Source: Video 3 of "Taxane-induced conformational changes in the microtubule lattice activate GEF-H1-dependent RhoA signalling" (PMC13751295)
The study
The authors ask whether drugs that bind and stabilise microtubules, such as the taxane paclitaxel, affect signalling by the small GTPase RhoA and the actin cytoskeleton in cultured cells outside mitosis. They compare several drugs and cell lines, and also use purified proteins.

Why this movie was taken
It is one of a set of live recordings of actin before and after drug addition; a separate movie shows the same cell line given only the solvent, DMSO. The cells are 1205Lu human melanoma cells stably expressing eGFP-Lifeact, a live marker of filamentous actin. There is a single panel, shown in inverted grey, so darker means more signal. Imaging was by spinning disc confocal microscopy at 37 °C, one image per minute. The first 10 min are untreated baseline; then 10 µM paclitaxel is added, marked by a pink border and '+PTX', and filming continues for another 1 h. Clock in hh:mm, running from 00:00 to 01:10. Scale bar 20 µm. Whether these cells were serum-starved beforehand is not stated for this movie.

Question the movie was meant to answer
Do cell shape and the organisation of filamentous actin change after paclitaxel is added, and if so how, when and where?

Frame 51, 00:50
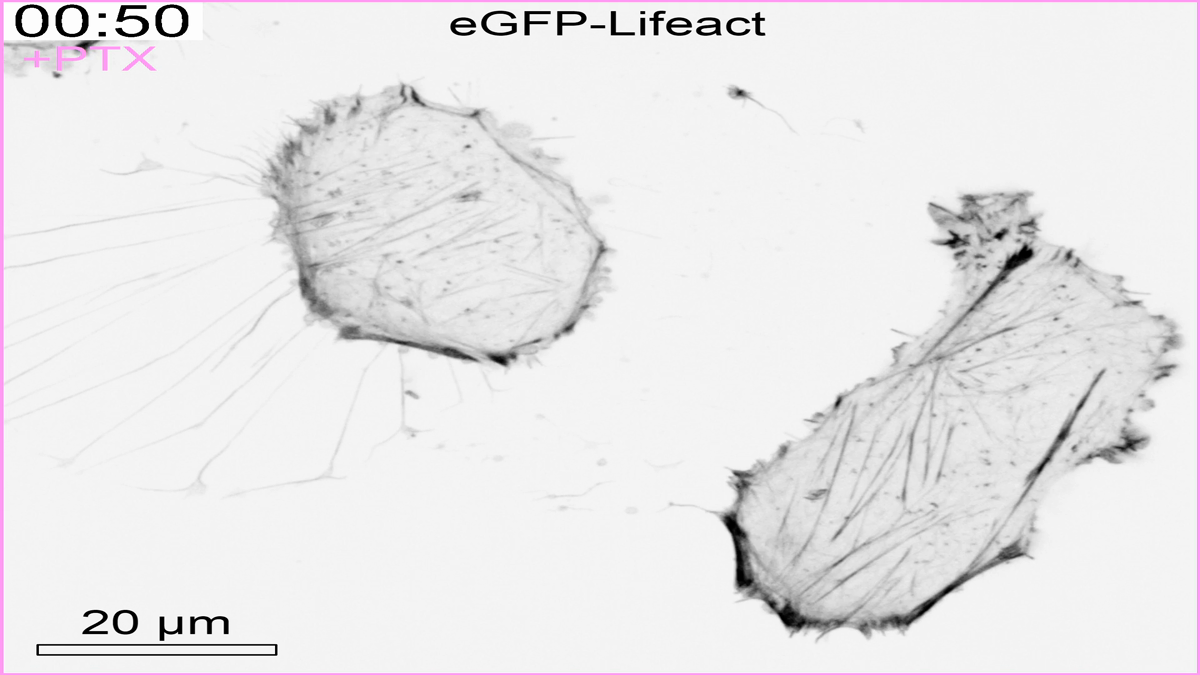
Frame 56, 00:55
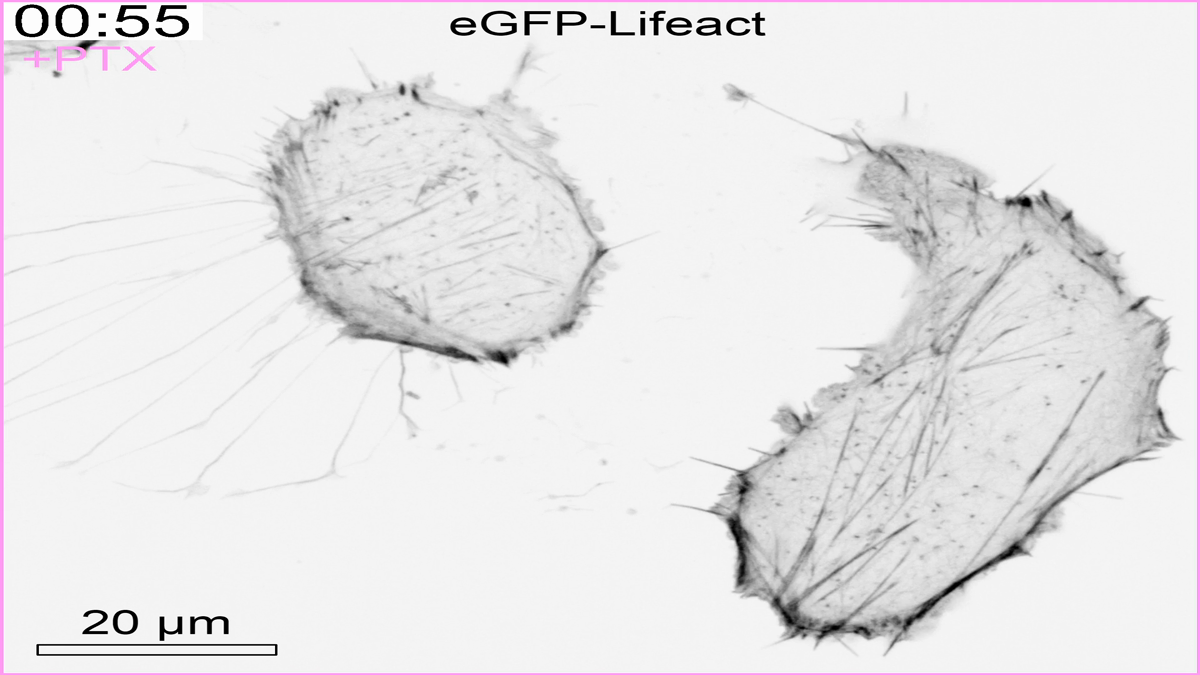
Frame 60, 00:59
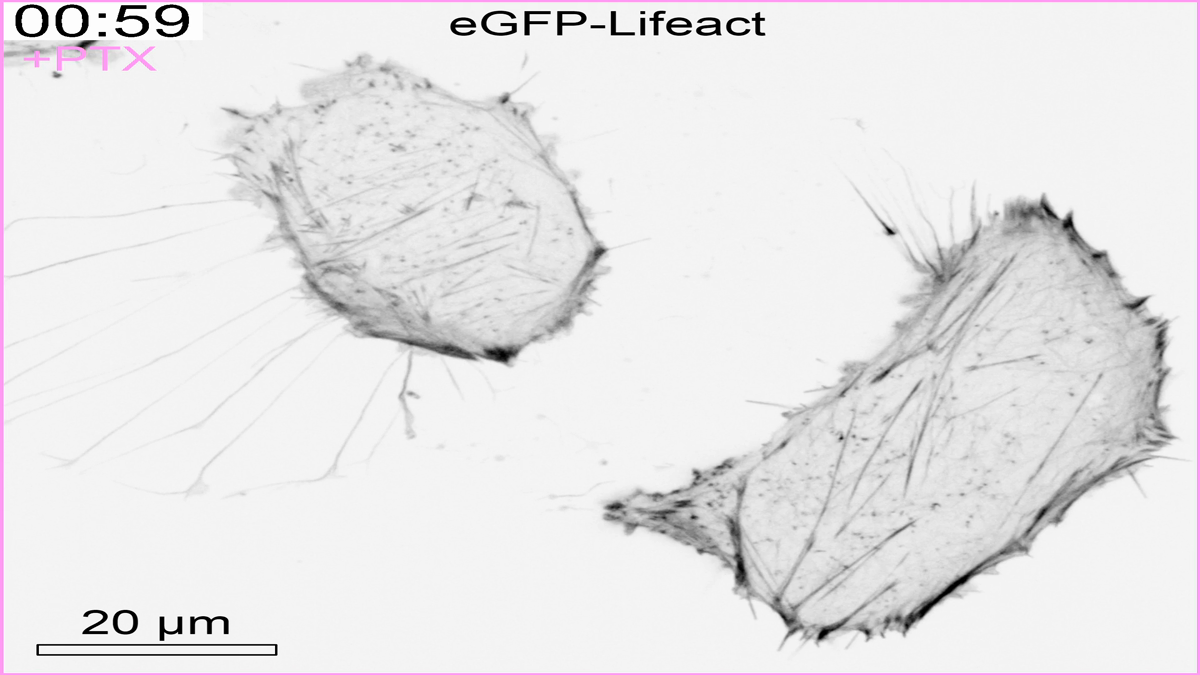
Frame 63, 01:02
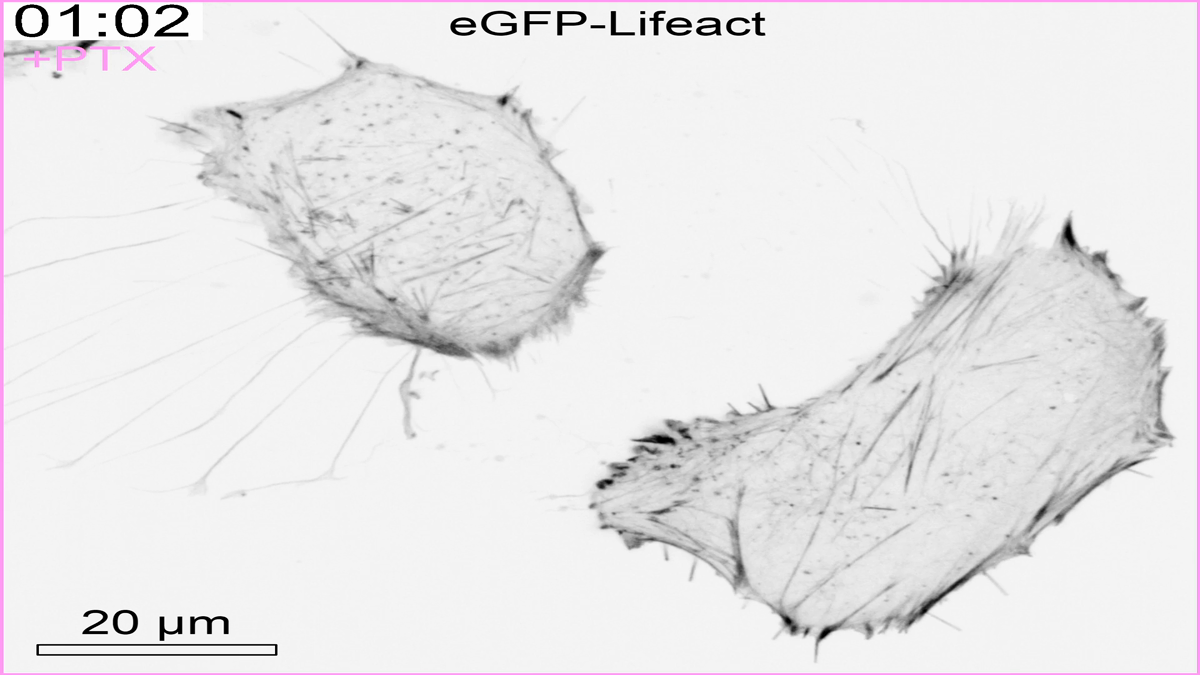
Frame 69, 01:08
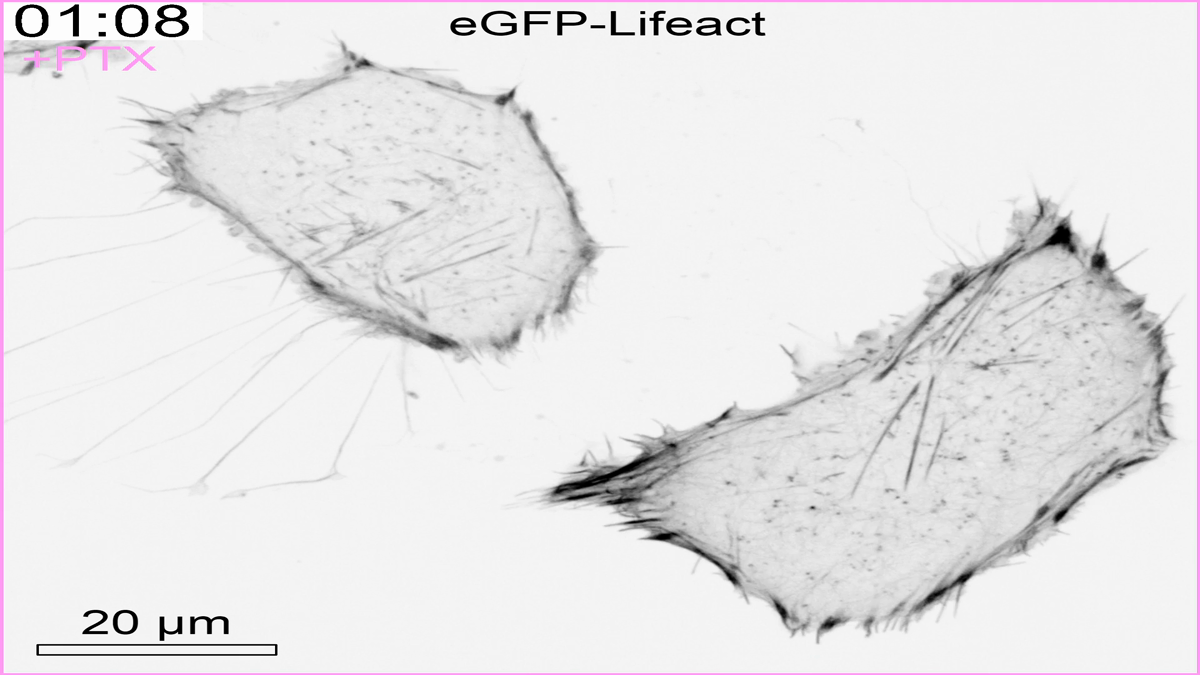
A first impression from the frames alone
Respreading protrusions run back toward adhesion residue the same cells left when they collapsed. Seen: the three largest late protrusions all approach residue from the collapse. The right-hand cell's upper fan grows to the thin fibre leading to its 00:14 actin remnant and then pulls it straight (00:54-00:56). Its wedge (00:56-01:06) advances along the line of faint scraps left at 00:14 on its former lower margin and ends close to the old junction corner. The left-hand cell's outgrowth (01:03-01:05) reaches within a few micrometres of a retraction-fibre node that had persisted off that side. Inference: residual integrin, matrix or membrane tracks may template recovery, giving the cell a substrate memory of its earlier shape. The notes treat these protrusions mainly as competing ends. Chance is a real alternative, because nearly all nearby ground had been occupied before.

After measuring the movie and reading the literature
Actin scraps not shown to steer cell recovery
After paclitaxel made cells collapse, two outgrowths of one melanoma cell ran back to scraps it had left and then withdrew, but neither cell in this movie shows a reliable link between scraps and direction of regrowth, while one cell in each of two other movies refilled its old outline.

The template idea does not pass its tests in this movie. On edge facing the old footprint, residue predicts regrowth at p<0.05 in 0 of 2 cells: right cell r=0.58 to 0.75, p=0.06 to 0.21; left cell r=-0.06 to 0.19, p=0.39 to 0.59. The tests of cause, cutting fibres or moving to fresh matrix, cannot be run here. With two cells the power is low, so guidance is unsupported rather than excluded.

What is seen: paclitaxel makes both melanoma cells collapse, leaving scraps and actin fibres on ground they had covered. Two of three claimed approaches are real, both by the right cell. Its fan grows from 0 to 119 µm2 between 00:46 and 00:55 towards a fibre and remnant, and the fibre goes straight. Its wedge starts where a thin tether already leaves the edge and runs over scraps to near the old junction corner. The third fails: the node off the left cell was gone by 01:00, before the edge arrived at 01:03, and that cell's densest fibres were hardly used.

Neither contact lasted. Within two to three minutes of the fibre going taut the remnant came off and was drawn in, and the fan shrank to 5 µm2; the wedge withdrew about 11 µm by the end. This fits pulling on old anchors at least as well as following them. Force and attachment are inferred.

Do cells refill old ground at all? Against even growth, 3 of 4 collapsed cells do: HT1080 94% v 52%, MDA-MB-231 80% v 44%, right 1205Lu 63% v 49%; the left 1205Lu cell falls below, 64% v 76%. Allowing growth stretched along the cell's own axis leaves 2 of 4: HT1080 (v up to 63%) and MDA-MB-231 (v up to 52%). The right 1205Lu cell loses its excess along its collapsed axis (64-68%), though not along its final axis. The MDA-MB-231 cell also shows none at its first time point (62% v 63%). DMSO and discodermolide cells do not collapse.

So footprint refilling is seen in one cell of each of two other lines, and is not established for 1205Lu. Whether it is read from the substrate or from inside the cell is untested.

The source paper and the authors' reply mention only 'slight respreading'. The nearest paper opened, PMC7614879, already shows footprint refilling along retraction fibres after mitosis and its loss when contractility breaks them. Only the interphase, paclitaxel setting remains new, on two single cells.

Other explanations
A. Residual tethers or matrix template recovery (first reader). For: 2 of 3 approaches; wedge starts at a tether; refilling in 2 of 2 other movies, 94% and 80%, beyond axis-stretched growth. Against: 0 of 2 cells significant; left cell below expectation; node gone before arrival; both contacted protrusions withdrew. About 15% for visible residue; about 30% for some general footprint bias in this movie.
B. Stored cell axis. For: in the right cell, stretching growth 4-8 fold along the collapsed axis gives 64-68% in footprint, equal to the 63% seen. Against: the same model along the final axis gives only 46-49%, and it fails in Videos 1 and 5. The model is symmetric and does not cover one-ended regrowth, so an internal front-back memory stays open there. About 40% contribution.
C. Pulling, not guidance. For: the remnant leaves within 2-3 min of the fibre going taut, then the fan collapses. Against: does not explain the approach before contact. About 50% for the fan.
D. Artefact (drift, repeats, scaling). Against: isolated scraps hold their places across frames. Brightness varies between frames, so summed signals are approximate. Under 5%.

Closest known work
NEAREST: PMC7614879 (opened, passages read). Same: cells refill the earlier footprint along retraction fibres; contractility severs fibres and the footprint is lost; ROCK inhibitor restores it. Differs: mitosis, MCF10A with RasV12, no taxane, many cells with causal tests.
PMC10165398 (opened, passages read): interphase HeLa cells rounding by Accutase leave retraction fibres whose tips slide, unlike mitosis. Closest on interphase rounding; no in-place respreading in the passages read.
PMC8257581 (opened, passages read): MDCK cells deposit matrix footprints that draw them back to visited ground on patterns.
PMC10431708 (opened, passages read): fibroblast tracks anchored by beta5 integrin guide cancer cells, which engulf them; another cell type's tracks.
PMC10920918 (search abstract only, checks, not opened): retraction fibres as non-canonical adhesions.
LEFT AS NEW: only the setting, interphase cells recovering in paclitaxel, with refilling in 2 single cells.

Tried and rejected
Whole-outline correlation (r=0.88): rejected, since sides without residue are largely never-occupied ground; redone on footprint-facing edge. Overlap of final and baseline shapes: rejected, the uncollapsed part dominates; replaced by newly gained area against even growth. Even growth as the only comparison: found too lenient; axis-stretched growth removed the right cell's excess, so the earlier claim of footprint bias in this movie is withdrawn. A first version of the restricted test gave no output and was rerun. High-gain viewing hid the residue; contrast-limited display used instead.

